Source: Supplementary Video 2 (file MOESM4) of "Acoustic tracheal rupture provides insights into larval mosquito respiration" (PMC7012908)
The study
The authors expose mosquito larvae in water to short pulses of underwater sound, a larvicide method reported earlier to damage the dorsal tracheal trunks (DTTs), the two large gas-containing tubes running the length of the abdomen. They use it to examine the larval tracheal system and the siphon, the breathing tube at the tail end.

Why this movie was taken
It belongs to a test of whether an intact siphon matters for the effect of sound. The siphon of third-instar Culex pipiens larvae was cut off with a scalpel near the junction of the DTTs and the felt chamber (the terminal chamber between spiracles and DTTs). Larvae then received 18 to 30 kHz sound in 500 Hz steps, 400 cycles per pulse; uncut larvae were the controls. One cut larva is filmed after exposure, unstained and unfixed, in a single colour light-microscope view. No marker is used. Frame interval, scale and time since exposure are not stated; the species is inferred from the methods.

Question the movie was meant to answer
What is the condition of the larva, its DTTs and its body cavity after sound exposure with the siphon removed, and does it move?

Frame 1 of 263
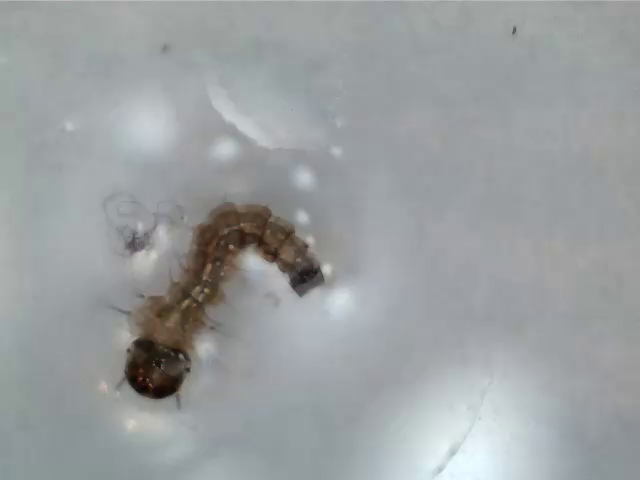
A mosquito larva breathes air through its tail: spiracles at the siphon tip open at the water surface into the felt chamber, which leads to the paired dorsal tracheal trunks (DTTs). Branches from these trunks carry oxygen to muscle, gut and nerve, and their gas also adds buoyancy. Gas is far more compressible than water or tissue, so sound pressure can make the trunks pulsate and strain their cuticle-lined walls. Removing the siphon opens this system near the felt chamber, so the experiment asks whether sound still injures trunks that have lost their normal terminal valve and may have leaked gas or taken in water.

Here the larva has a sclerotised head, an outwardly continuous thorax and a segmented abdomen bent into a hook, ending in a dark, blunt stump consistent with the cut siphon base. The trunks do not stand out as two continuous, silvery gas columns; only a pale, interrupted streak with small bright patches follows the midline. These could be residual tracheal gas, gut or glare from the cuticle, so neither rupture nor flooding is established. No wide body-wall tear or obvious spill of tissue is visible. The bend could be active muscle contraction or a passive posture, and one frame cannot show whether the larva is alive.

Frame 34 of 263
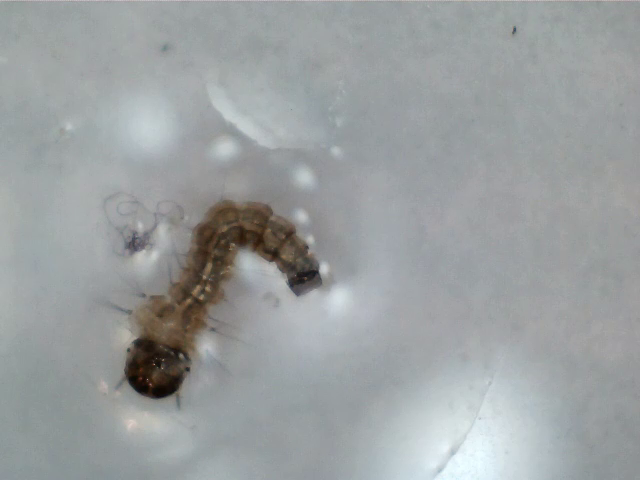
The larva is almost at rest but is probably still settling at the tail. Head and thorax hold their outline, with no wriggle, head turn or wave of bending, while the siphon stump creeps toward the head side by about 1% of body length. The creep slows to almost nothing by the end of the interval, as it would if rear muscles were giving up the last tension of a movement made before filming, or if cuticle and body-fluid pressure were relaxing. The earliest frames lose fine detail to compression, so the size of the creep is approximate, but the head and nearby debris show no matching shift. Stillness does not show death. Mosquito larvae can rest motionless, and this one may be weakened by surgery, oxygen shortage or sound. Some oxygen could still enter from the water, as measured in submerged Aedes larvae (PMC10889830).

The clearer view shows a dark transverse band and a paler, squared-off sleeve at the tail, consistent with a remnant of the hardened siphon. The interrupted midline streak stays in place, with no visible gas movement, advancing water or tissue escaping from the stump. Whatever injury the trunks have, it is not visibly progressing here; the streak still cannot be assigned confidently to trachea or gut.

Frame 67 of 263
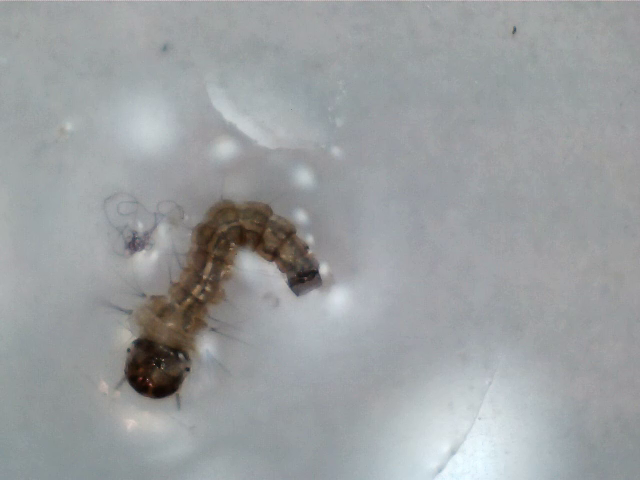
The larva remains quiescent: no body-wall muscle contraction bends the abdomen, turns the head or shifts the siphon stump, and the thoracic bristles keep their positions. The hooked posture therefore needs no active movement to explain it. Relaxed muscle with a stiff cuticle and body-fluid pressure could hold it, although steady muscle tone would look the same. A resting larva, one paralysed by injury or oxygen shortage, and a dead one all remain possible.

Inside the abdomen, the pale midline pieces keep their lengths and gaps from segment to segment, so no gas column is visibly breaking up, draining or refilling. If they are tracheal gas, it is stationary; if they are gut, no peristaltic wave is visible at this scale. No bubble or tissue emerges from the stump. Any loss of gas or tearing of the trunks probably happened before filming, but these frames do not show whether sound or the cut caused it.

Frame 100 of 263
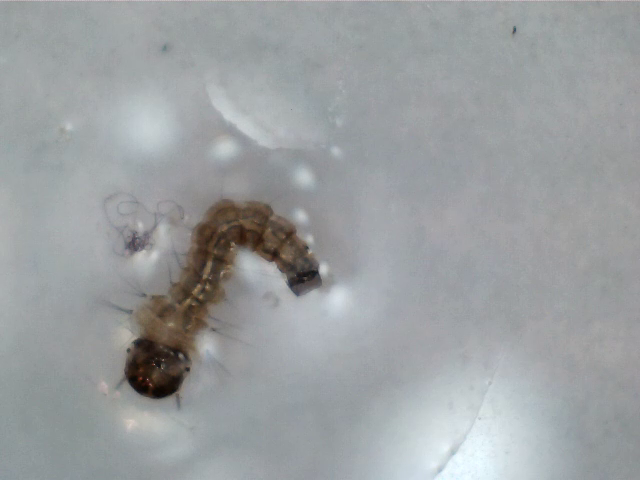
The larva stays quiescent, and nothing inside it is seen to beat or contract. Head, bristles, segment outlines and siphon stump hold position. Along the front midline the pale pieces change only slightly: a few bright points fade or sharpen in one direction, most of it between about frames 80 and 95, and none returns to its earlier state. The outline of the abdominal arch creeps very slightly over the same period. A slight roll or settling of the abdomen, which changes how light strikes the midline, explains this better than an organ at work; slow sliding of gut contents or residual tracheal gas is possible.

A beating heart or peristaltic gut should displace the midline back and forth. No such rhythm appears, but only repeated shifts of roughly half a per cent of body length would be seen here, so a weak heartbeat under pigmented cuticle could be missed. Life therefore remains undecided. No bubble or tissue leaves the stump, and two full gas-filled trunks still cannot be made out.

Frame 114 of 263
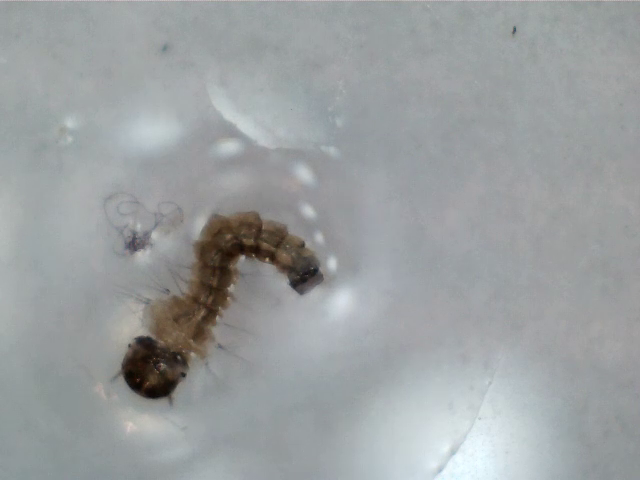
The larva moves for the first time, so its body-wall muscles and their nerves probably still work. It holds its posture until frame 111, then quickly rolls and rebends: the abdominal arch drops, the thorax and bristles swing to a new angle, and the head turns slightly, while the stump hardly moves. Unequal contraction of muscles on the two sides would twist a fluid-filled body this way. The nearby tangle of debris stays put, which argues against simple drift, but reflections from the water distort at the same time, so an unseen touch or water disturbance remains possible.

The abrupt start, after a hundred frames with almost no change, looks like a switch from rest to activity and not a gradual drift. The bright patches of the midline fade as the body turns, probably through changed viewing angle rather than gas loss. No bubble or tissue leaves the stump.

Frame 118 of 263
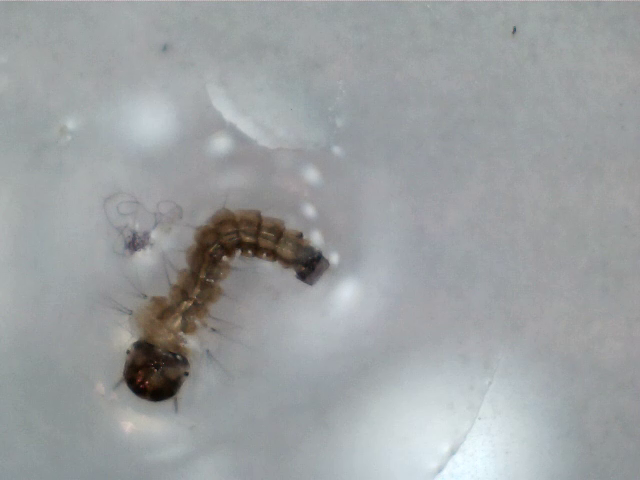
The larva is rolling again and opening its hook, more gradually than in the first quick movement. Over these four frames the abdominal arch widens and the siphon stump swings outward, while the thorax turns about its long axis and the head shifts only slightly. The bend could open because flexor muscles relax and the cuticle and body-fluid pressure recoil, or because muscles on the inner and outer sides trade tension. The debris tangle stays in place, but the surface reflections shift again, so a disturbance of the water is still not excluded.

As the body turns, the bright midline returns along the front abdomen, supporting the view that it faded through a changed angle and not gas loss. Behind the bend, two thin parallel lines now cross several segments. They could be remnants of the paired DTTs, but also the edges of the gut or dorsal vessel; neither is a broad, silvery gas column. No bubble or tissue emerges from the stump.

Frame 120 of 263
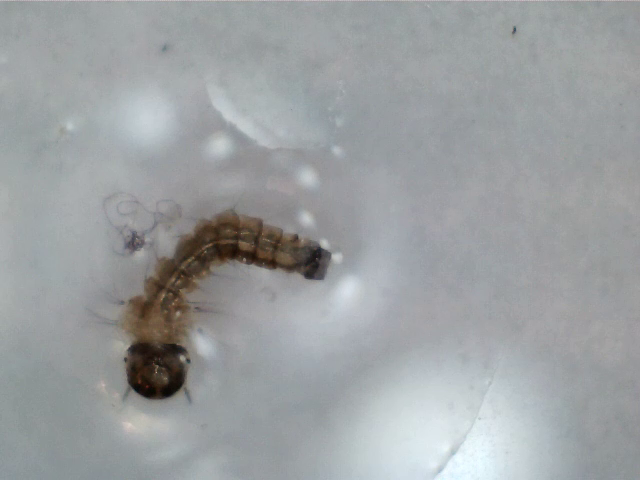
The larva now carries the roll through to its head, which makes muscle action more likely than recoil of the abdomen alone. The head capsule swings into line with the thorax, so both eyes and both antennae show almost symmetrically, while the thoracic bristles spread evenly to either side. At the same time the abdominal hook opens further and the siphon stump tilts outward, and both changes advance throughout the interval. Neck, thoracic and abdominal muscles contracting together would explain it, although a push from moving water could also roll the body.

With the larva seen more squarely, a thin, nearly continuous pale line runs from the front abdomen around the bend, and a second line lies beside it farther back. This pairing slightly strengthens the case for collapsed or narrowed DTTs, but gut edges or dorsal vessel still fit. The lines hold together through the bending, and no bubble or tissue leaves the stump.

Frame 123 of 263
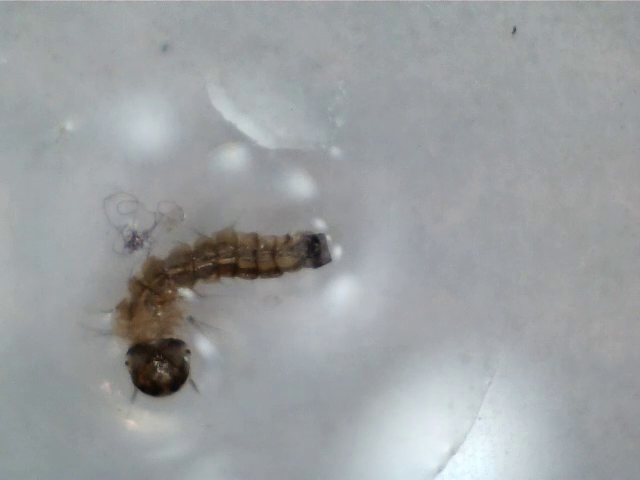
The larva now concentrates its bend near the thorax, as the abdomen behind it straightens. The arch sinks steadily over these three frames and the middle and rear segments come nearly into line, while the front abdomen turns more sharply against the thorax. The head shifts little, but the siphon stump swings steadily outward by about 4% of body length. This headward shift of the bend suggests that longitudinal muscles change tension in successive segments, with body-fluid pressure keeping the straightened part firm. Elastic recoil alone explains the new sharp bend less well, although moving water could still contribute. The larva repositions its body but does not deliver the vigorous side-to-side stroke of a swimming mosquito larva.

The pale line and its fainter neighbour bend with the segments without visibly breaking, so they mark internal structures, still either narrowed DTTs or gut or vessel edges. A bright spot appears inside the new bend, but it resembles the shifting surface reflections and is not evidence of escaped gas.

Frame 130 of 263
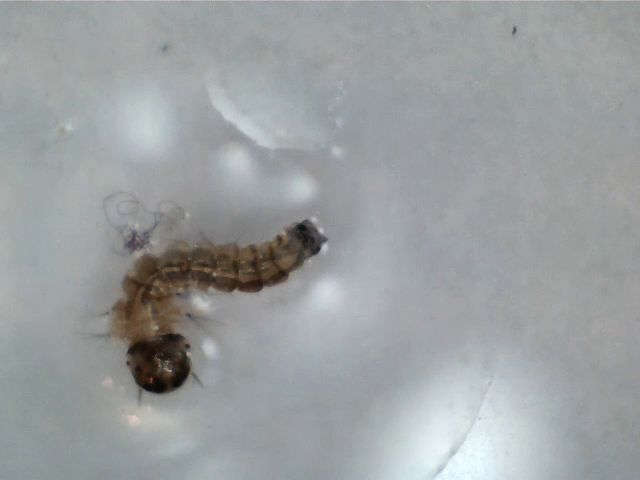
The larva now bends the two ends of its abdomen in opposite directions, the best evidence so far that its muscles are under segment-by-segment nerve control. The front abdomen keeps its sharp turn against the thorax, while the last few segments, nearly straight before, curl the other way and tilt the siphon stump outward. Most of the curl is complete by about frame 127, and the larva then largely holds it, with only a slight roll of the head and front abdomen. Recoil toward the old hook would not readily give this shallow S; longitudinal muscles shortening on opposite sides at the two ends would, although water movement could still contribute. The posture is still not a swimming stroke.

As the front abdomen rolls, its pale line becomes more continuous and can be followed around the bend toward the thorax. That continuity suits a long tube, but narrowed DTT, gut and dorsal vessel remain candidates. Even with the rear strongly flexed, no bubble or tissue visibly leaves the stump.

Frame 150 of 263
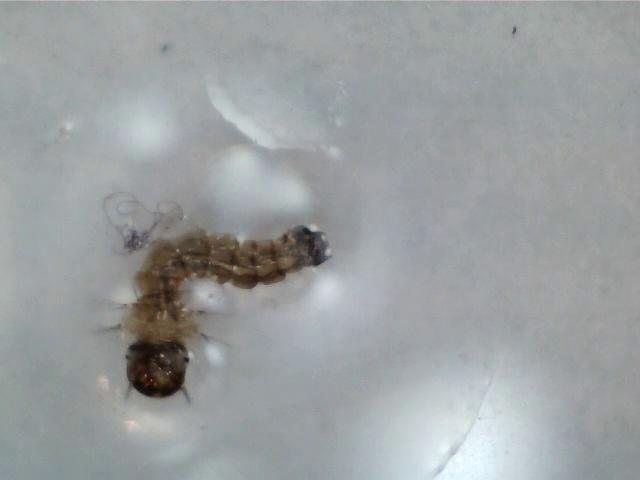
The larva works in bouts: it nearly rests until about frame 143, with only the rear curl easing and the siphon stump tipping back, then moves again over the last few frames. The thorax swings into line with the head, its bristles spread evenly, and the sharp fold opens. The bend passes tailward into the front abdomen, the reverse of the shift by frame 123, exposing the first abdominal segments. Muscles on the inside of the fold probably relax while those farther back shorten. A rest followed by a new, differently directed movement argues further for nerve-driven muscle, although the reflections change with this bout too, so moving water is not ruled out. It remains a repositioning without a swimming stroke.

As the front abdomen turns, its pale line breaks up and fades while the rear stretch persists, so viewing angle explains the loss better than draining gas. Bright points on the stump neither grow nor detach, giving no sign of escaping bubbles.

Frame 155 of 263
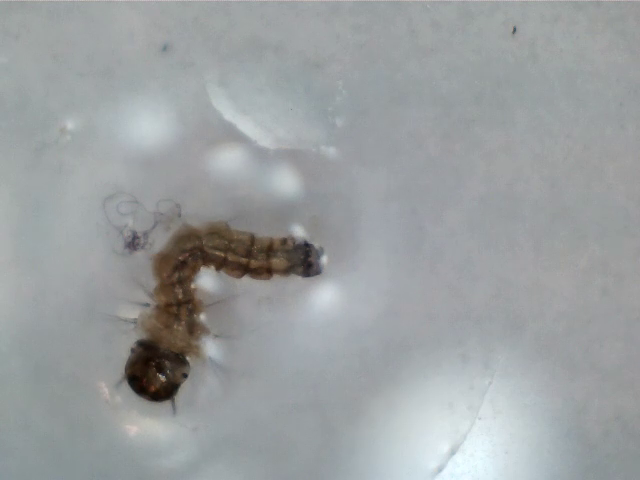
The larva continues the same bout, passing its bend farther tailward while the head and thorax twist. More front abdominal segments now lie on the head side of the bend, and the last segments lose their outward curl, bringing the siphon stump nearly into line. Longitudinal muscles probably relax on the curled side of the rear while muscles near the bend shorten. The head rolls and tilts gradually, so its eyes and antennae are no longer symmetrical, suggesting that neck and thoracic muscles pull unequally. Reflections close to the body change most, while distant ones hardly alter. That fits a larva disturbing its own water film better than a general current moving it, although a local touch remains possible.

The rear pale line persists beside a fainter parallel edge through the straightening, but still cannot be assigned to DTT, gut or vessel. A bright patch develops beside the stump; without a distinct rim or detachment it resembles surface glare more than escaping gas.

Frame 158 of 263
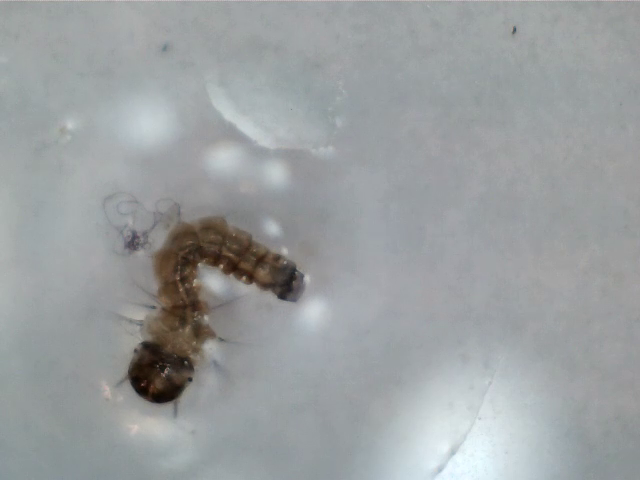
The larva now folds its abdomen back into a hook, bringing the siphon stump round toward the head side. The rear half swings inward almost as one piece at a steady rate, about 4% of body length per frame, while the thorax and head only tilt a little. Segments on the inner side become more lobed and crowded, as expected if longitudinal muscles there shorten and the cuticle buckles against the body fluid. By the end the stump is already nearer the head than in the starting hook. Recoil toward that posture should slow before reaching it, so a steady swing past it favours active shortening, though elastic recoil may help at first. It is a single bend with no swimming stroke.

The pale line sharpens again in the front abdomen as the body turns, and the rear stretch also persists, so this internal structure survives repeated bending; whether it is DTT, gut or vessel remains unresolved. The bright patch beside the stump is left behind as the tail swings away, without a bubble's rim, which supports surface glare rather than escaping gas.

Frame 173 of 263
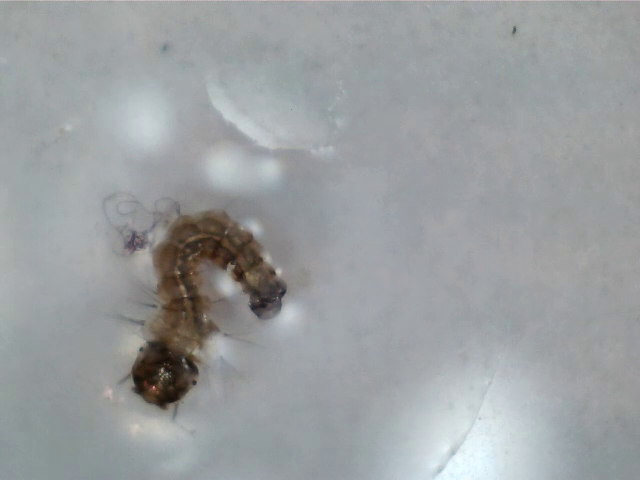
The larva finishes folding into a hook tighter than the one it started in, then opens its mouthparts. The rear abdomen sweeps toward the head side at an undiminished rate until about frame 160, slows, and stops by about frame 165. The stump then lies about a quarter nearer the head than in the starting hook, so recoil to the original posture does not explain the fold. Inner-side longitudinal muscles probably pull it past that point, with the final slowing set by crowded cuticle and body-fluid pressure.

The head then acts almost alone. It makes small turns until about frame 172, and between frames 172 and 173 a pair of short brownish projections appears at the front of the head capsule, between the antennae. The head outline, thorax and abdomen hold still at that step, so a muscle-driven opening fits better than a change of view. They are probably the lateral palatal brushes, which in other mosquito larvae fold against the head capsule at rest (PMC9661258); mandibles or maxillae are possible. Moving water would hardly do this.

The pale line becomes a smoother arc around the bend, still DTT, gut or vessel. The siphon remnant turns into clearer view, with no visible escape of gas or tissue.

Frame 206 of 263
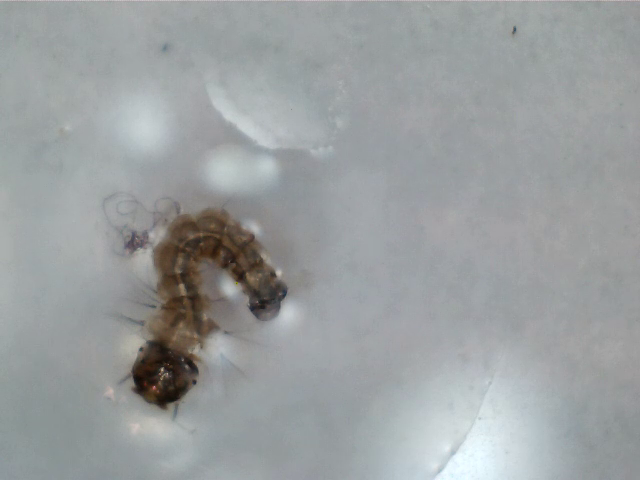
The larva is resting again, so its activity still comes as short bouts separated by long pauses. Head, abdominal hook and siphon stump hold their positions, and the earlier fold gains no further bend. The paired projections at the front of the head, probably its mouth brushes, stay out for the whole rest without beating visibly, so they are held open and not sweeping water as in ordinary filter feeding. Holding the hook needs little active shortening; stiff cuticle, crowded segments and low muscle tone could maintain it. The pause could be normal rest or weakness from surgery, oxygen shortage or sound, and without an uncut control in view these cannot be separated.

Inside the still body, the front midline changes slowly from a narrow streak into blockier pale pieces, and dark patches become distinct at the thorax–abdomen junction. Both changes run one way together and slow toward the end, with no back-and-forth. This fits a slight roll as the body settles, or slow movement of gut contents or fluid, better than a contracting gut or beating vessel. The fleck on the inner rear margin dims in place, supporting glare. No bubble or tissue leaves the stump, and no broad gas-filled trunk appears.

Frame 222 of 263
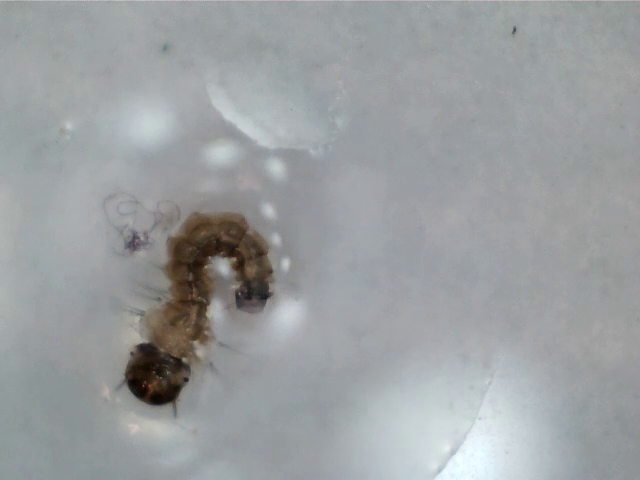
The larva starts a third bout, taking in its mouthparts and flexing its abdomen past the resting hook, which again favours active muscle over recoil. It rests until about frame 217. By frame 219 the thorax and front abdomen have rolled while the stump barely moves, and the paired projections at the front of the head, present at frame 218, are gone; folded mouth brushes would explain this, though the head turns at the same time. Then the rear abdomen swings toward the head side, tightening the hook into a narrow U as the head tilts. Longitudinal muscles on the inner side probably shorten against body-fluid pressure, although the roll may exaggerate the narrowing. The debris tangle stays put, but a local touch or water movement is still possible.

The pale midline breaks into small specks and is nearly lost by the end, again as the body rolls, so a changed angle explains this better than draining gas. Bright spots line the water the rear abdomen has just left. They lie along its flank, separate from the stump, while nearby reflections also reshape, so they are probably glare from a disturbed water film and not escaped bubbles.

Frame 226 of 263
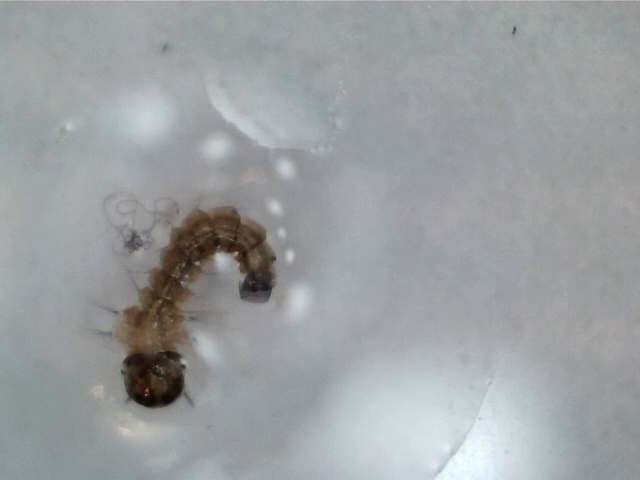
The larva relaxes the tight U from the front, while the rear abdomen keeps its curl, so the two halves are again controlled somewhat separately. Until about frame 224 the U only tightens a little more, the siphon stump drawing up toward the arch; then the thorax rolls, the front abdomen straightens and swings outward into line with it, and the head turns until eyes and antennae are nearly symmetrical. The stump itself scarcely moves during this turn. Inner-side longitudinal muscles of the front segments probably relax, letting cuticle and body-fluid pressure straighten them, while uneven pull across the thorax and neck produces the twist. The larva squared its head and thorax in a similar way in both earlier bouts, which makes a recurring righting or repositioning movement plausible, though water movement could still help.

The pale line returns from thorax to bend as the body turns, confirming that its loss by frame 222 was mostly viewing angle and not draining gas. It remains too thin and interrupted to identify as DTT. No bubble or tissue leaves the stump.

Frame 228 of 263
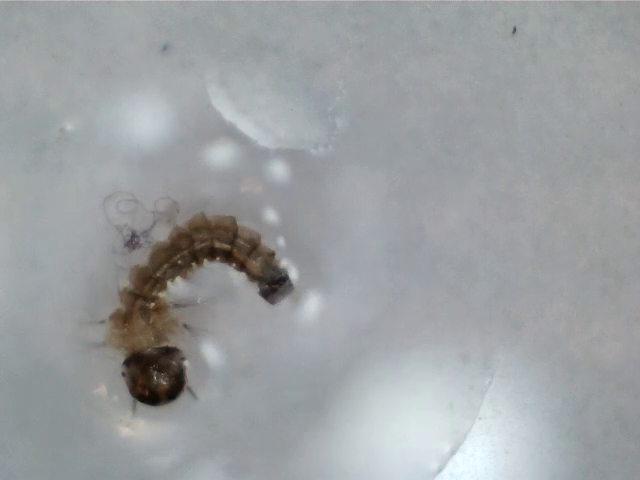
The larva now releases the rear half of the hook, so relaxation of this third bout reaches the tail after the front abdomen had already straightened. The siphon stump swings outward at an even rate, about 4% of body length per frame, and the bend spreads from a tight rear U into a broad arch along nearly the whole abdomen. Longitudinal muscles on the inner side of the rear segments probably let go, leaving cuticle and body-fluid pressure to open them. Recoil alone explains less well why the front abdomen, nearly straight before, curves again as the thorax tilts outward under an almost stationary head; muscle tension is probably being redistributed between segments, though water movement could add to it.

The pale line becomes nearly continuous from the front abdomen through the arch, lying closer to the inner margin as the body rolls. It is intact over this length, but DTT, gut and vessel remain possible. The bright spots beside the tail reshape without drifting off, again favouring glare over bubbles.

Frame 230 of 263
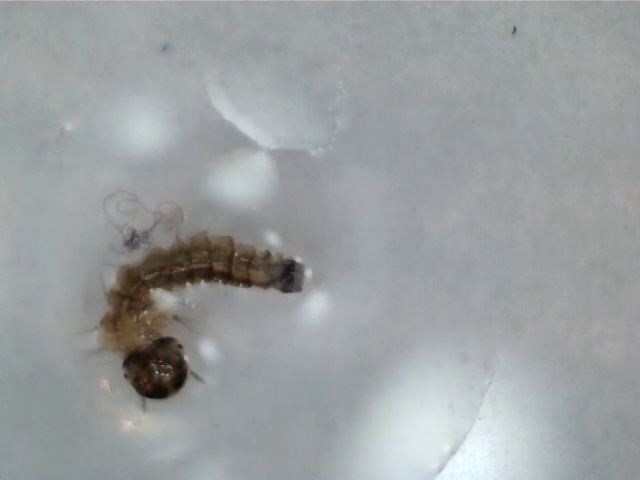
The larva straightens the rear and middle of its abdomen and gathers the bend near the thorax, repeating the headward shift of its first bout. The siphon stump swings outward in both steps; most of the arch's drop comes in the second, as the last segments line up, the front abdomen turns more sharply and the head tilts slightly. Inner-side muscles in the rear probably relax as those near the thorax shorten, with body-fluid pressure firming the straightened part. The repeated sequence (hook opening, head squaring, bend moving forward) suggests a patterned nerve output, and makes random pushes from the water less likely. It is still a repositioning, not a swimming stroke.

As the rear straightens, the pale line stays traceable almost to the stump, with a fainter parallel line in the middle segments. Pairing fits narrowed DTTs, but gut or vessel edges remain possible. No bubble or tissue leaves the stump; the bright patches above the abdomen merge as the body drops, consistent with surface glare.

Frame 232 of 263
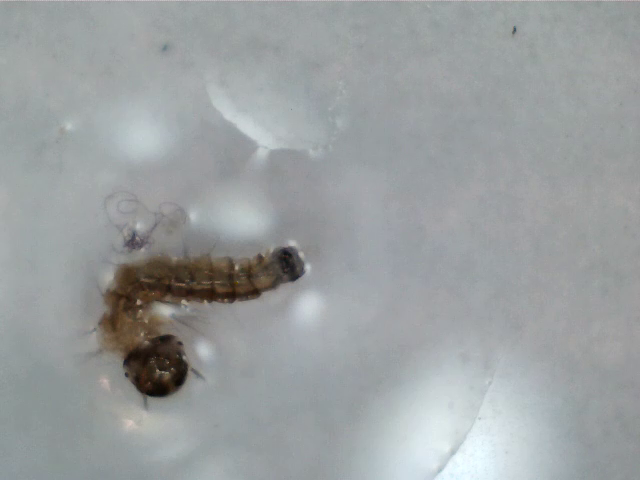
The larva follows its headward shift of bend with an outward curl of the tail, repeating the shallow S of its first bout. By frame 231 the arch has dropped and the abdomen is almost straight, folded at about a right angle to the thorax. The last segments then tip the siphon stump outward, while the head barely moves. Because the rear passes beyond straight, relaxation of the inner-side muscles is not enough; outer-side longitudinal muscles probably shorten there while inner-side muscles hold the front fold. Seeing this order twice strengthens the case for a patterned, segment-by-segment nerve output surviving both surgery and sound, although it still gives no swimming stroke.

Two thin, pale, roughly parallel lines now run through several middle segments. This pairing again suits narrowed DTTs, but gut or vessel edges are not excluded, and neither line looks like a full gas column. The stump releases no visible bubble or tissue, even as its end turns into a new view.

